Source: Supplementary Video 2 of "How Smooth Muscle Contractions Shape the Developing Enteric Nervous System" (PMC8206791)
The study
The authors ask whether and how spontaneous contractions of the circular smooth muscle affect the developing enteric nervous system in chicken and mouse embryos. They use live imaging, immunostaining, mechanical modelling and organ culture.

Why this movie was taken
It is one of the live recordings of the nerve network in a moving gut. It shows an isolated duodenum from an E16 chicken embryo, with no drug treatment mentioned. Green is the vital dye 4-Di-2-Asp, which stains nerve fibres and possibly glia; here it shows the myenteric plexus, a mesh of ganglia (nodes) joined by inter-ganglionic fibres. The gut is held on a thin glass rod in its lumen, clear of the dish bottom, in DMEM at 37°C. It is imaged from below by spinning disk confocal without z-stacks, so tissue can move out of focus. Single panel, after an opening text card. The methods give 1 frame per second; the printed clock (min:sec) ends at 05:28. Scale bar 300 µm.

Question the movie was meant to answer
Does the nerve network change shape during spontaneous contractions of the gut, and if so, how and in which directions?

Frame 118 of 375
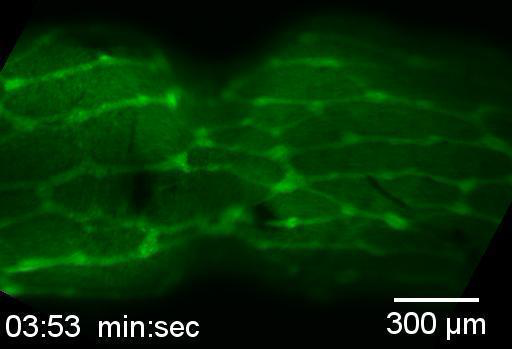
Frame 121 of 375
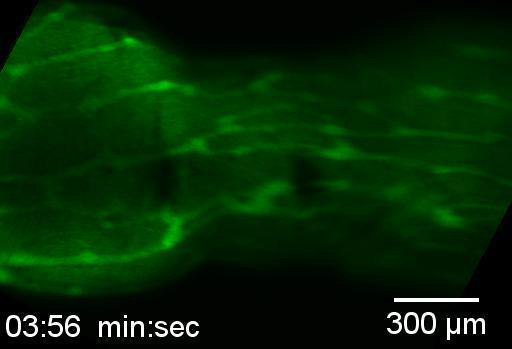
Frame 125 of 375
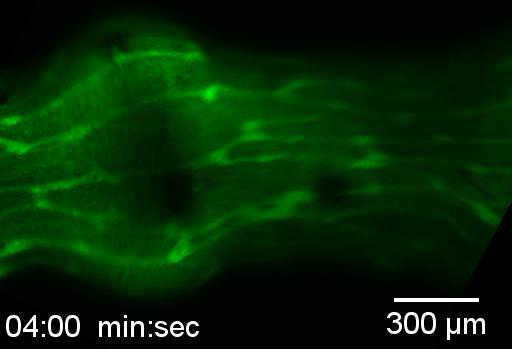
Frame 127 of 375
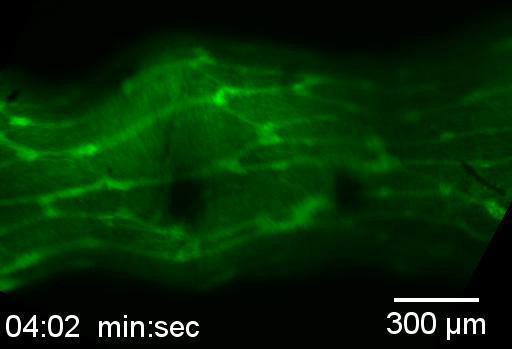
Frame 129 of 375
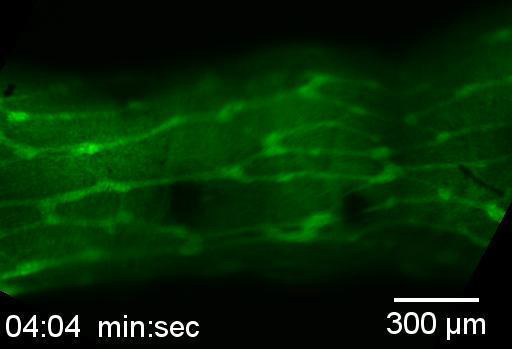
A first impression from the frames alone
Strands lengthen by about a third in seconds with little slack to unfold, and shorten again without buckling. Earlier tracing gave a path only about 3% longer than the straight distance at rest, against about 30% growth in visible path. No obvious folds or waves appear when the strand is shortest (frames 164-178). Many peripheral nerves store slack as undulations; this plexus seems not to at this resolution. The fibres may be elastic and pre-tensioned, slide within bundles, or hold slack in coils too fine to resolve. Which is true decides how much strain individual axons feel and whether contraction could drive growth or mechanosensory signalling.

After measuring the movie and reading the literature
Gut nerve strands lengthen; hidden slack not excluded
When a squeeze passes along one embryonic chicken gut, three of three measured nerve strands lengthen by 35 to 45 percent in about ten seconds and then shorten again, but only one of them was clearly shown to have almost no visible slack, and fine waves in single fibres could not be seen.

As a ring of muscle squeezes an E16 chick duodenum, the nerve strands of the myenteric plexus lengthen along the gut and then shorten. Do they pull out slack, or stretch? The tests that would decide this, single-axon paths in three dimensions and a cut to show tension, cannot be done on this movie.

The lengthening is real in 3 of 3 traced strands, in one contraction of one gut; the second half of the file is a replay. Strand AB goes from 116 px to about 157 px in nine seconds, holds, returns by frame 152, then creeps to about 100 px. Its end-to-end distance, which needs no tracing, changes equally (x1.36). The other two reach about x1.45. In Video 1, 2 of 2 strands lengthen by about 10-20%.

The low-slack claim is clear in only 1 of 3. AB's path is 1.03 of the straight distance before the squeeze, about 1.02 when stretched and 1.04-1.05 when shortest, with one frame at 1.09. EA speaks against it: 1.11 to 1.16 in several short frames, so straightening bends could supply up to about 40% of its change, unless that dim strand was mistraced. CD is too noisy. A lighter tracer gave higher ratios everywhere. Synthetic strands with 30-35% slack in waves of 40 µm or less are read as nearly straight, and 80 µm waves only partly. AB's lateral scatter is also somewhat higher when it is short.

The strands seem to be carried by the wall: two dark marks separate by x1.43, and one bead keeps its place on AB. This is not uniform. AB later shortens to x0.85 while the marks return only to their starting distance, and EA relaxes before AB. Tilt is unlikely as the cause, since it needs about 300 µm of depth in a strand sharp along its length (inference).

Staying free of coarse folds does not show pre-tension, because a strand attached to a shortening wall would do the same. Elastic stretch, fine waves and sliding remain open.

The nearest paper is the source itself, which reports the stretch and cites this movie for it without mentioning slack. Worm axons that stay straight under strain, cultured chick axons that recover in 5-10 s and inferred fibre tension in chick plexus are related. What is left as new is small: one strand with little slack at wavelengths above about 80-100 µm, and the limit of that test.

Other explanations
1. Fine waves of axons inside a straight bundle (about 60 µm or less). For: tracers are blind to them; AB lateral scatter is higher when short. Against: AB width stays 5.5-6.5 px throughout, but those profiles were recentred, which can remove waves. Probability of a large share: 0.4-0.5.

2. Visible bends straightening. For: EA path/chord falls from 1.11-1.16 to 1.01; AB f178 is 1.09. Against: AB otherwise 1.03-1.05, and EA at f116 is 1.025. It contributes in some strands; unlikely to be the whole effect, since path itself grows in all three (0.1).

3. Pre-tensioned elastic strands. For: AB shortens about 15% below f116 without coarse folds. Against: a strand attached to a shortening wall would also stay straight. Not tested by any cut; cannot tell.

4. Projection or focus. Some error is certain, because the neck tilts and blurs. Tilt when stretched would make the lengthening an underestimate. As the main cause: 0.05.

5. Mesh angles closing only. This happens, as the authors say, but single-strand paths also lengthen. Rejected as a full account.

6. Tracing error. A few percent to over 10% for EA and CD ratios. It cannot make the x1.36 chord change, but it can undo the slack result in EA and CD.

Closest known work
Nearest: PMC8206791 (opened), the same movie; it reports reversible longitudinal strain between ganglia. Left as new: traced path against straight distance in one strand, and the resolution limit of that test.

PMC8222382 (opened, passages): names interganglionic fibre tension as a likely factor in chicken ganglion shape; inferred there, with no slack measurement in the passages read.

PMC5298879 (opened, passages): C. elegans touch axons keep a stable straight shape under body-movement strain and buckle when spectrin tension is reduced; single axons in a worm.

PMC7190353 (opened, passages): cultured chick sensory axons have rest tension and recover length 5-10 s after release; not gut.

PMC4547500 (abstract only): stretch growth of axons in culture.

Gabella and Trigg 1984 (fixed ganglia in different contractile states): known only as cited in the source.

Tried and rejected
Counting the second half of the file as a repeat: it is a replay. Strand width and brightness as a test of thinning: width did not change and brightness followed focus. A heavily smoothing tracer (a straight synthetic read 0.986): replaced by a lighter one, which kept the same blind range but raised all real ratios. Video 1 for slack: scatter too large for a 10-20% stretch, and the sign was opposite. Absence of buckling as proof of tension: not valid for an attached strand. Treating 3 of 3 strands as slack-free: EA and CD do not support it.

